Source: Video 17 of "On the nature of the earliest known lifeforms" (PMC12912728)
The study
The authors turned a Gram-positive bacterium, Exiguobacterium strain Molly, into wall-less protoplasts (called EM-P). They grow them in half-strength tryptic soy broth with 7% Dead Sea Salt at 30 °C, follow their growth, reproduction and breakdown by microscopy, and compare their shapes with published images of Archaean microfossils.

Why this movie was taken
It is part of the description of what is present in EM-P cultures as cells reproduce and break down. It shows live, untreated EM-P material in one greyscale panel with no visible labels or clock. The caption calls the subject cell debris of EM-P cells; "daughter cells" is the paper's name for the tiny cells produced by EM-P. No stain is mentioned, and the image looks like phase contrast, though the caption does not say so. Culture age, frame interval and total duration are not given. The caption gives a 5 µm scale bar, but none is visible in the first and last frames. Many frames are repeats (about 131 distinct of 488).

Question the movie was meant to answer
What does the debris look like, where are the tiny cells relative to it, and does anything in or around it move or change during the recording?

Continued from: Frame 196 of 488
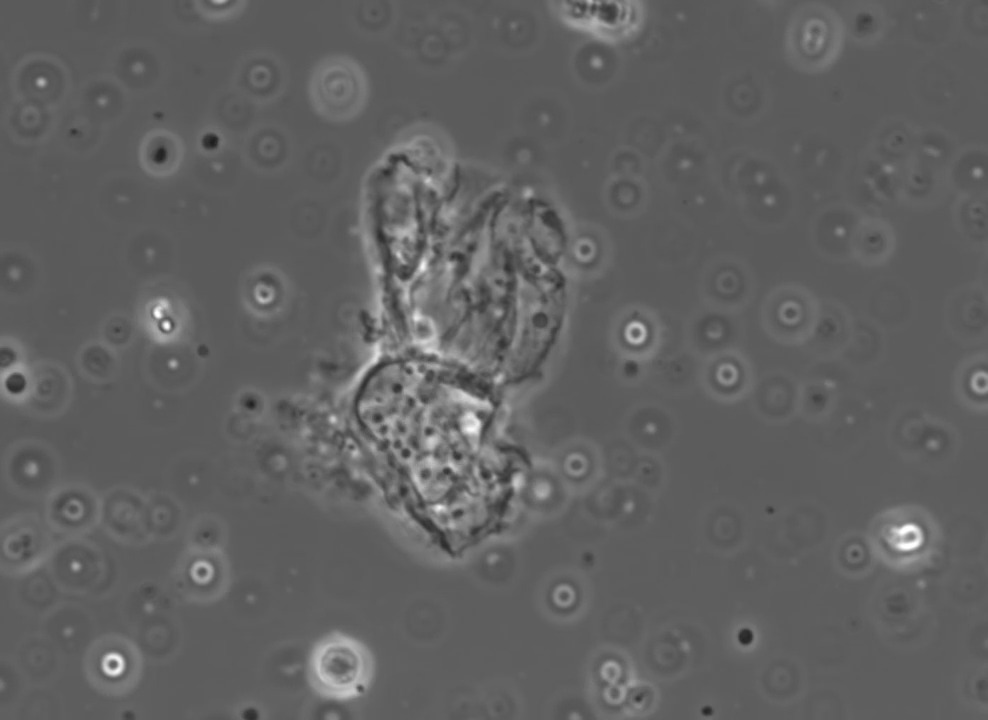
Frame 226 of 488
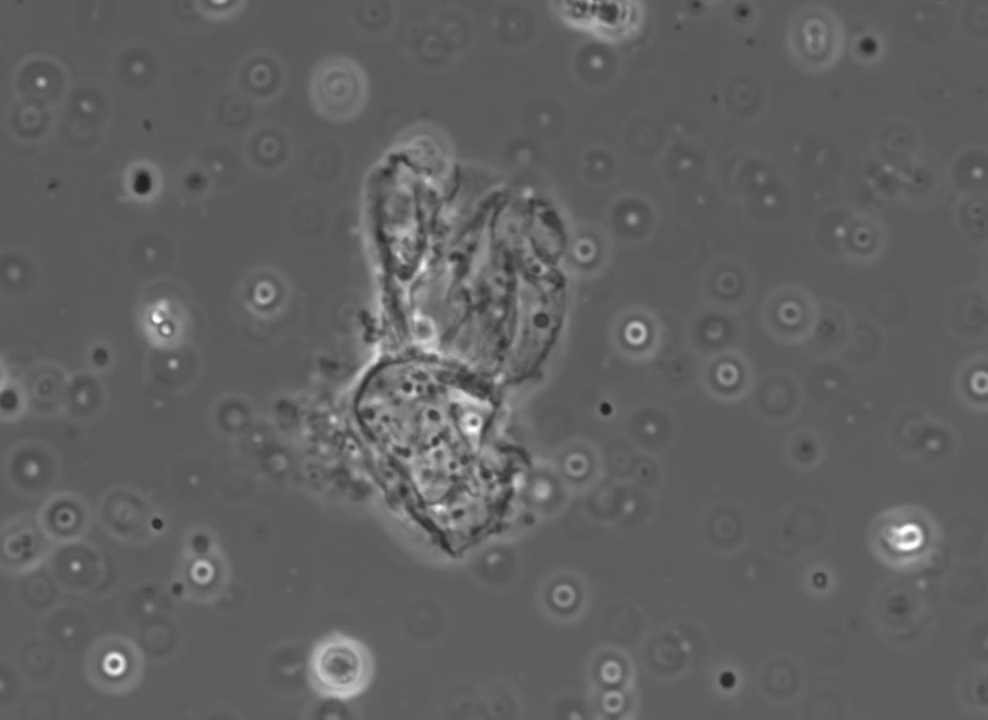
The tiny bodies still pass through the view as suspended particles, and some now arrive from outside it. Small dense bodies enter past the field edge on the lobe side, so drift from elsewhere in the culture can replenish the free population without release from this debris. The elongated cell near the lobes dims to a smaller, paler-centred profile and then returns dense and whole, a reversible excursion in depth rather than leakage or division. The speck near it falls behind and their gap widens, which argues against a lasting tether.

A dense speck touching the halo of the large bright cell moves along its edge and is then lost; I read this as another drifting neighbour rather than a bud. A small body likewise fades as it crosses the attached ringed spot near the still-joined refractile pair, then reappears on the spot's far side. Seen only from then on, it would look like a bud leaving. The sharp body newly visible beside the pouch is the blurred one that was nearer the lobes, drifting past the debris.

Inside the pouch, granules briefly gather under the upper margin, then disperse, as loose contents would. The largest granule loses its dense profile at the margin, probably by leaving focus; the envelope and folds do not change.

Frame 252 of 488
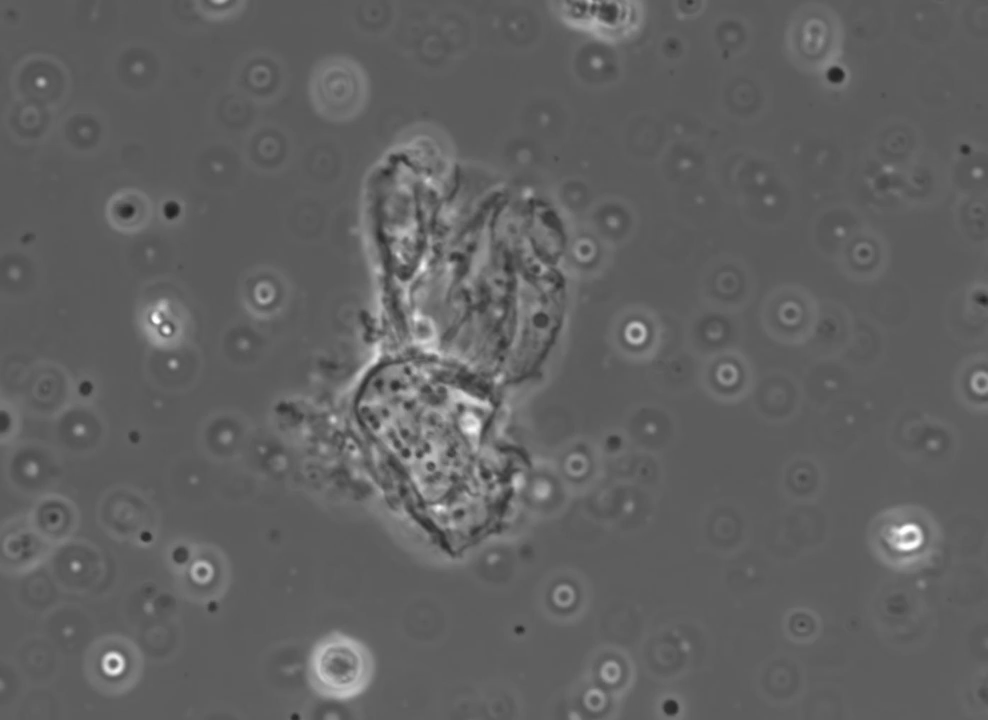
The flow is carrying neighbouring cells along together without any sign that they are joined. The elongated cell near the lobes and the smaller body beside it drift toward the pouch end in near parallel, a clear gap always between them. As they go, the smaller body sharpens into a dense profile and the elongated cell ends ringed and pale-edged, so they are probably separate cells changing depth rather than a dividing pair.

A faint body slides out from under the attached ringed cell near the refractile pair, which stays put. This is the small dense body that earlier drifted onto that ringed cell, so it has passed across rather than budded off. Likewise a tiny dense speck emerges beside another attached ringed cell beyond the pouch and drifts away; a speck had drifted onto the opposite side of that cell before, so passage again explains it best.

A dim body near the pouch's flank opposite the spill moves down past the tip. It had been drifting outside that flank already and does not come through the border.

Inside the pouch, granules keep moving through focus, but the number sharp at once stays about the same, so mixing in depth remains sufficient. The largest is no longer distinct at the margin. The refractile pair stays joined.

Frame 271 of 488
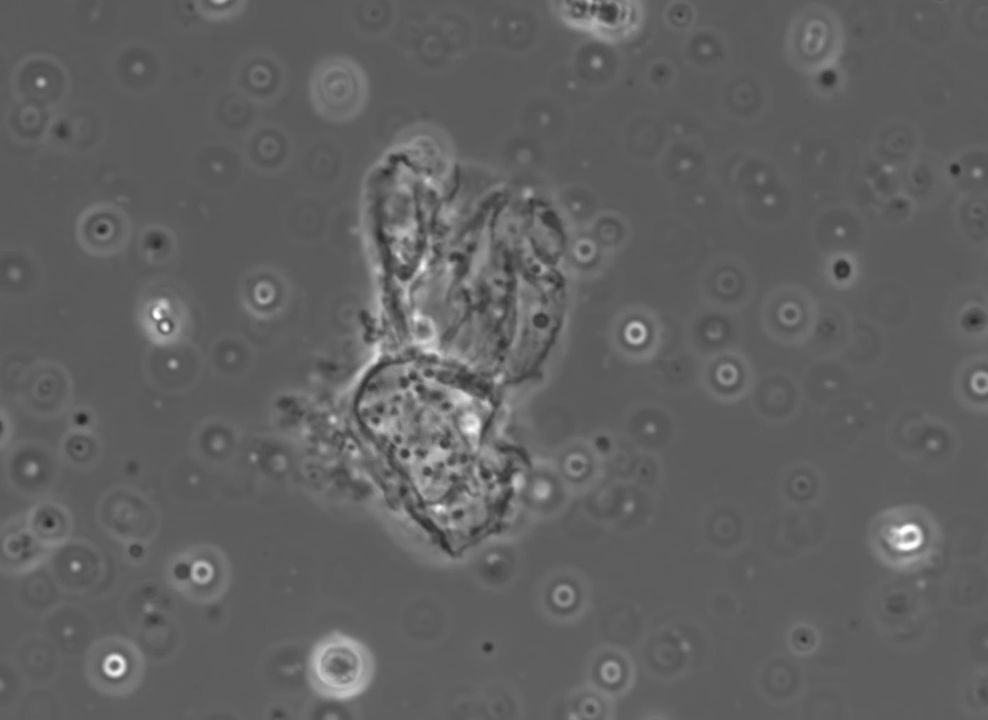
The free cells are still carried passively, but at unequal speeds. The smaller cell near the lobes and a dense body beyond the pouch move several times farther than the dense body beside the large ringed cell on the opposite side. The slower one may be closer to the glass, where flow and diffusion are hindered, or may be briefly adhering.

The elongated cell and its smaller companion keep a clear gap as they drift. The former tilts repeatedly and ends small and ringed, while the latter blurs, supporting tumbling and depth changes in separate cells. Beside the lobes, a bright-centred ringed body drifts a short way and abruptly becomes dense, so an existing cell has come into focus. Two ringed neighbours beyond the pouch move apart, one fixed and the other drifting, which favours chance proximity over division.

Pouch granules reshuffle within the intact border, whereas the granule in the folded lobe barely moves, so its surroundings probably restrain it more. The refractile pair remains joined, and no release is visible.

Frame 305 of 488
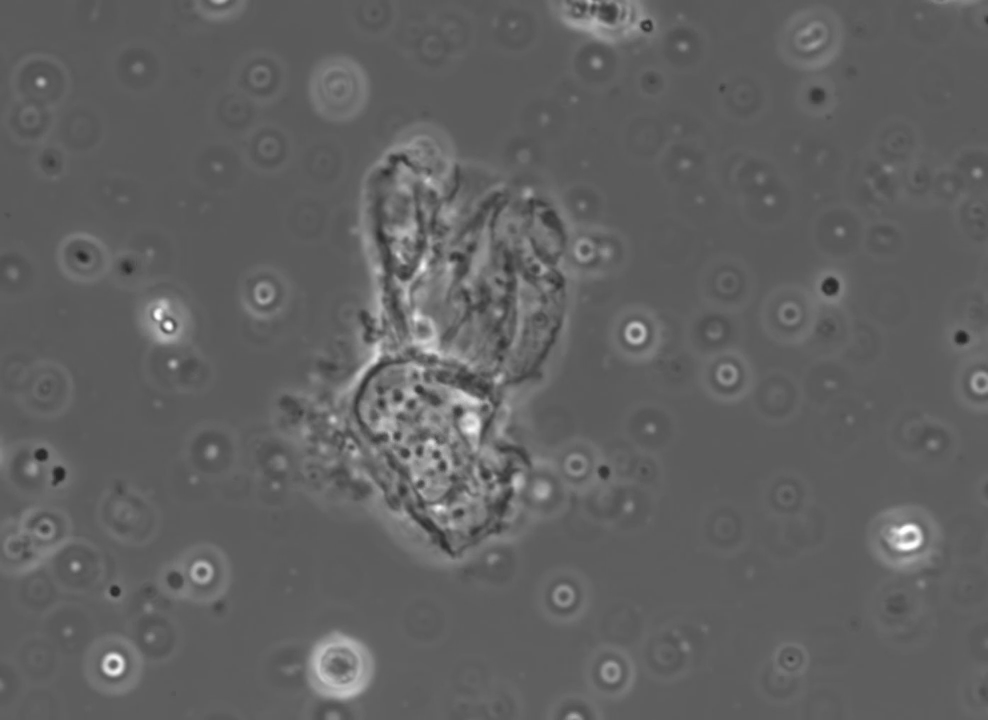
The drifting cells now give a clearer sign of shared flow. Several dense bodies far apart on the side opposite the granular spill shift by nearly the same distance and direction, as cells carried by one current would, whereas independent swimmers would diverge. Some on the spill side travel up to about twice as far. The dense bodies beside ringed cells on the opposite side now keep pace with their neighbours, so whatever slowed one of them before, nearness to the glass or brief adhesion, was not lasting.

Near the spill, a ringed neighbour of a dense cell sharpens into a second dense body across a narrow gap. Both were already present, so this is a depth change rather than division. Farther toward the lobes, the loosely spaced pair drifts on together; one shows an oval, tilting profile, the other sharpens, blurs and sharpens again. A small dense body beside the bright cluster beyond the lobes came in from the field edge, so it was not shed there.

Pouch granules keep reshuffling within an intact border, the refractile pair stays joined, and no release is visible.

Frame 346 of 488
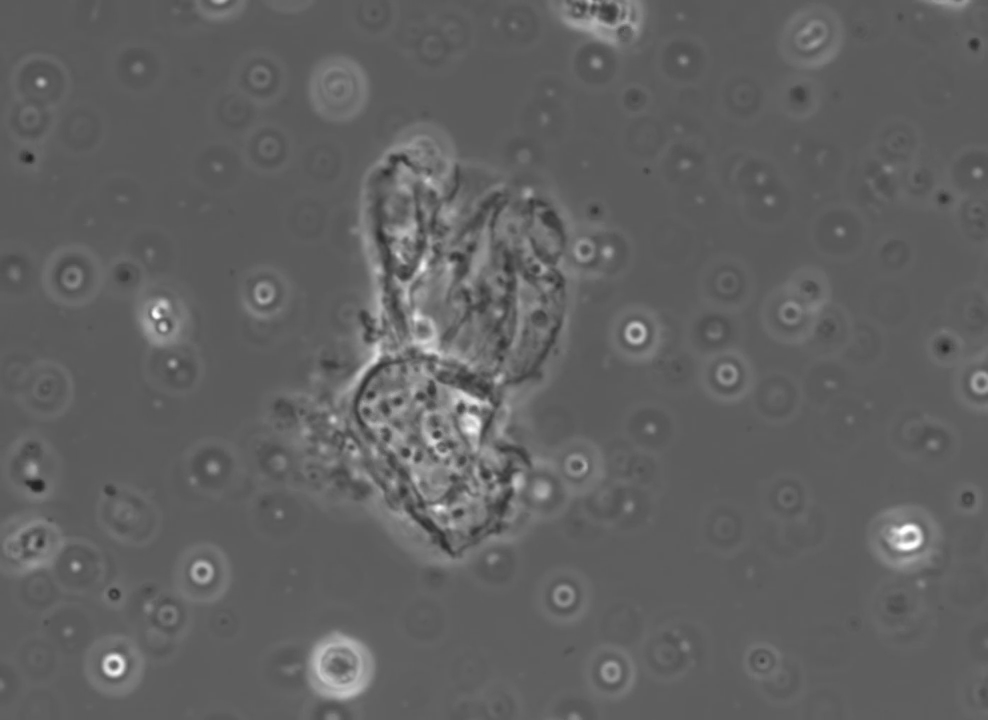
The current around the debris slackens on both sides, to roughly half its earlier pace, so Brownian steps now show more clearly. On the side opposite the spill, several separated cells end up displaced mostly crosswise, toward the debris, while many on the spill side still head toward the pouch end. Others on the opposite side keep the usual course, so this difference is within the scatter expected of slow drift plus Brownian motion; it needs neither swimming nor deflection by the debris.

Beside an attached ringed cell below the spill, a blurred body sharpens into a dense cell, then drifts off and becomes a pale-centred ring, a full pass through focus without lysis. A dense neighbour hardly moves but fades and returns, so it is probably held near the glass.

Two ringed bodies near the spill-side edge come together inside what looks like one halo. Haloed doublets can therefore arise by overlap or contact, without division.

Pouch granules reshuffle inside the intact border, and a granule is distinct again in a folded lobe. The refractile pair stays joined as its lower member dims, probably by tilting.

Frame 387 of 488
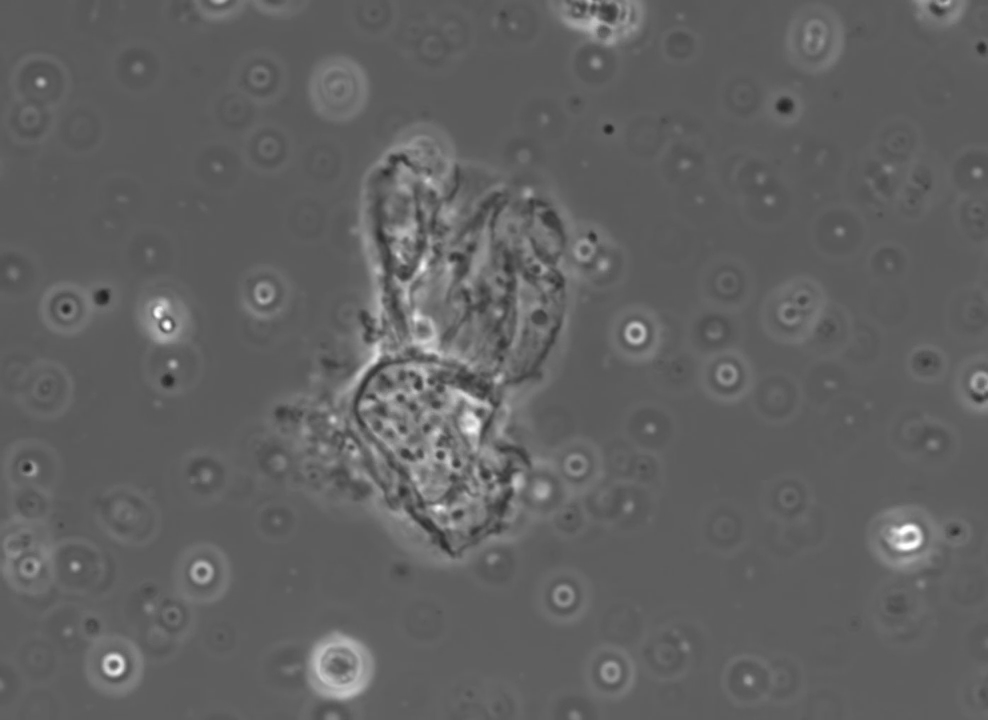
The free cells are still being carried passively, and two encounters show how easily drift can look like reproduction. Below the refractile pair, a dense body darkens inside the halo of an attached ringed spot, then sits beside it. The spot stays unchanged, and a dim body had already drifted up to the spot and lain inside its halo before, so this is most likely the same cell coming into focus rather than a bud. Nearer the lobes, a dense cell sharpens beside a drifting ringed one. Both move toward the pouch end and their gap narrows, the opposite of daughters separating.

The haloed doublet near the spill-side edge loosens into two overlapping rings, supporting overlap or brief contact. Beyond the pouch, a dense cell becomes pale-centred as it leaves focus.

A body just off the pouch tip sharpens, blurs and moves on toward the spill side. It had drifted round from the opposite flank outside the border, so it is a passing cell rather than one released at the tip. More granules are sharp in the upper pouch while its border holds, as in earlier mixing cycles. The refractile pair's lower member brightens again, confirming that its dimming was reversible, probably tilting.

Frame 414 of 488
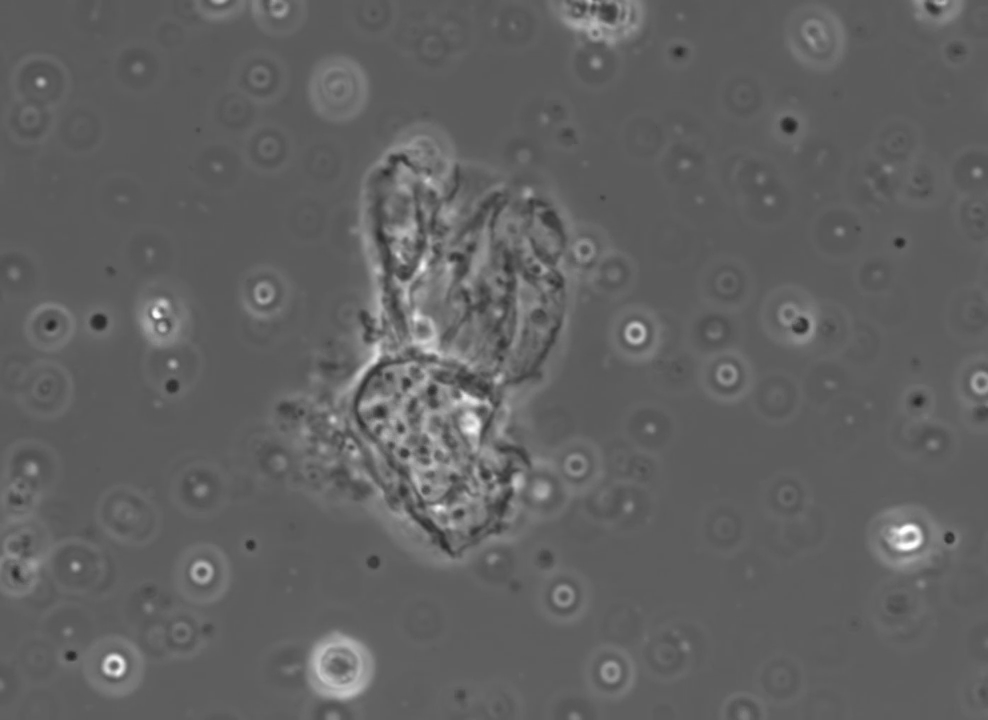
The free cells are still drifting and tumbling, and one previously ringed profile shows how orientation can hide a cell's shape. Beside its dense neighbour on the spill side, it becomes a distinctly oval, dense body and then a small round one again. This is the elongated cell seen earlier near the lobes, still with no constriction, so turning end-on fits better than growth or division. The gap to the neighbour, which had narrowed, now widens, supporting two separate cells.

The dense body below the refractile pair fades, returns to one side of its attached spot, then settles below it. It hardly travels while others drift past. Because it reached the spot by drifting, slowed movement near the glass or a loose new attachment are both possible.

The body off the pouch tip sharpens and moves sideways, away from the debris, completing its passage round the tip. A faint ring below the spill likewise sharpens into a small dense cell. Pouch granules reshuffle inside the intact border, and a large dense granule is sharp again at the same margin site as the largest one earlier. If it is the same granule, it only left focus and stayed near that edge. The refractile pair tilts but stays joined.

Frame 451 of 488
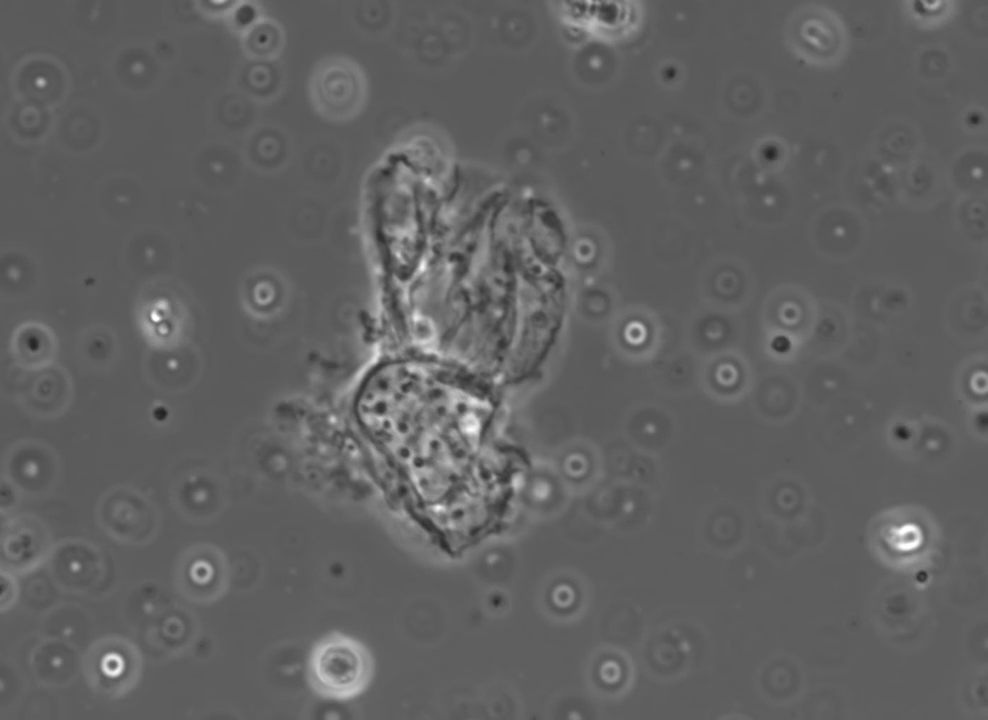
The free cells are again carried by one shared drift. Dense bodies on both sides of the debris move toward the pouch end and toward the spill side, as they did before the slack spell.

The dense cell below the refractile pair gradually leaves its attached spot, with one backward step, roughly doubling its distance. I would therefore drop the attachment; slowed drift near the glass suffices. The cell that overlapped a ringed neighbour on the opposite side likewise clears its halo, so its contact was not lasting.

Near the spill-side edge, the lower of the two overlapping ringed bodies drifts out of view while the upper stays, confirming they were separate. The elongated cell keeps tilting as its dense neighbour blurs away.

A body sharpens beyond the pouch. It is the cell that had been drifting down the side opposite the spill, dimming and sharpening as it went, so it was not released here. Granules reshuffle inside the intact border, and the refractile pair stays joined.

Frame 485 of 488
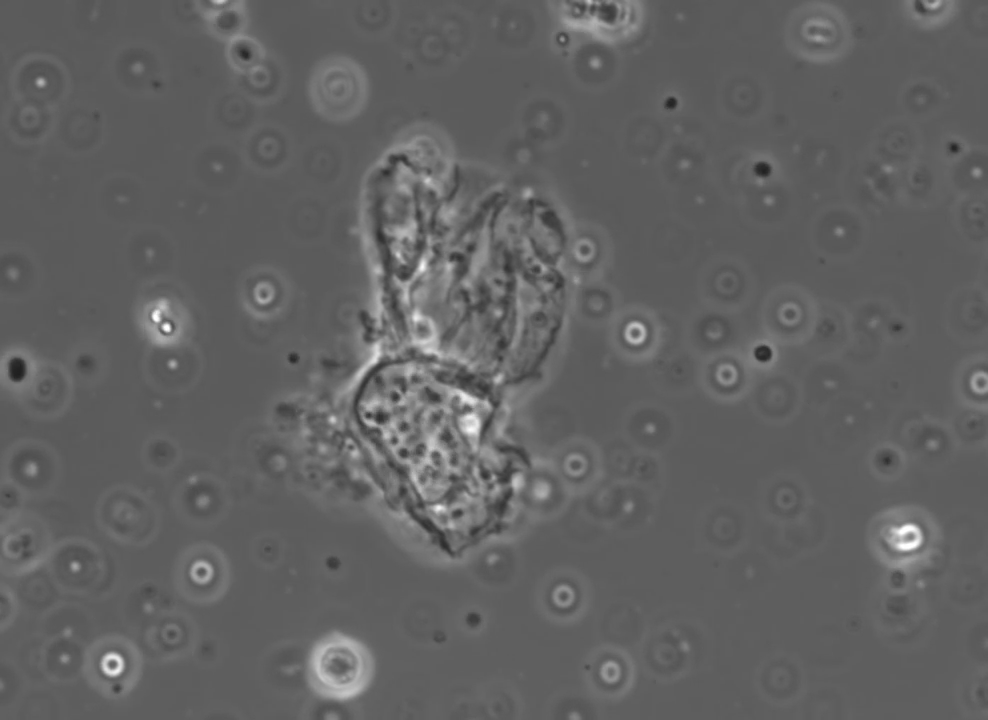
The free cells are still carried by the shared drift toward the pouch end and the spill side. The dense cell that left its attached spot below the refractile pair moves farther, blurs, sharpens, then fades into a faint ring, so it is leaving focus rather than lysing. Near the spill-side edge, the elongated cell darkens into a large, dense oval and moves clear of a fixed ringed neighbour. It has drifted and tumbled across the view in one piece, so no division occurred in it during the recording.

A small dense granule overlaps the tip of the loose granular material, then sits a short distance beyond it, jittering after an early step. It could be mistaken for something shed from the debris, but a dim ringed body had hovered over that tip well before and sharpens into this granule as it moves off. A drifter coming into focus therefore fits better than release, and nothing comes through the pouch border.

Pouch granules reshuffle inside that intact border, the lobes hold their folds, and the refractile pair tilts while joined. The remains persist as a passive, confining envelope; movement alone does not show that the tiny cells are alive.

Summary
EM-P cells lack a wall, so a membrane alone encloses their contents. Here the debris appears to be a spent envelope, with collapsed, folded lobes joined to a pouch that still confines dense granules. Loose granular material on the pouch's flank is probably leaked contents, but no rupture was seen. Times are frame numbers only, because the interval is unknown.

From frame 1 to 485 the envelope kept its folds and border. Granules moved freely only in the upper and middle pouch; its pointed tip stayed as still as the lobes, apart from one jiggling lobe granule. The number of sharp granules fluctuated without a trend, which fits loose contents mixing in depth and gives no sign of multiplication or loss. The largest granule stayed near the margin through 170, was indistinct from about 226, and a similar one was sharp at that site again by 410.

Outside, tiny bodies drifted mainly from lobe end to pouch end and toward the spill side, most slowly between 305 and 346. With the mean drift removed, successive steps showed no directional memory, as expected of Brownian particles. Bodies tumbled and passed through focus while attached ones stayed put. Apparent births mostly resolved as focus changes or cells crossing attached neighbours, and some bodies entered from outside the field (226).

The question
The movie answers the question partly. It clearly shows debris as a creased envelope with a granule-filled pouch and loose granular material (1, 84, 485). Tiny bodies lie all around it, both suspended and attached, and similar-looking granules lie inside; whether those are daughter cells is unproven. In Listeria L-forms, collapse of a mother cell releases daughter vesicles that mostly stay intact [PMC3368840], so live progeny in such remains are plausible. Movement is also clear: free bodies drift and jostle (5, 305, 451), and pouch granules rearrange (84, 132, 252), while the envelope keeps its shape. Slow flow plus Brownian motion suffices for this.

Neither confirmed division nor escape through the pouch border was seen. One elongated cell crossed the view from 1 to 485 in one piece. Bodies that seemed to leave the pouch tip (387) or the loose material (485) had already been drifting outside. A tiny speck leaving the halo of the elongated cell (132 to 151) remains ambiguous. Viability and parentage remain unanswered.

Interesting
1. Part of the pouch holds mobile granules although its tip and the attached lobes are immobile. It may be a resealed compartment or a surviving internal vesicle within the collapsed envelope. I am confident of confinement during the movie, less so of sealing. Membrane dye plus a small and a large fluorescent tracer in the medium would test its permeability; DNA and viability stains would show whether the granules are cells.

2. Granules differ in mobility: small ones mix freely, the largest stays near one margin site, one on the lower margin does not move at all, and one in a folded lobe barely moves (132, 271). Size, tethering or residual cytoplasm could explain this; I am moderately sure of the difference, not its cause. Timed particle tracking with membrane labelling, comparing displacement with granule size, would help separate these.

3. Two kinds of joined pair persist: the refractile pair tilts without separating (5 to 485), and a tiny two-beaded body tumbles as a unit with its beads still joined (84 to 151). Either could be a stalled division, a membrane-linked doublet or adhesion. I am sure they persist, unsure why. Photobleaching a cytoplasmic dye in one member would test continuity; longer timed imaging would test division.

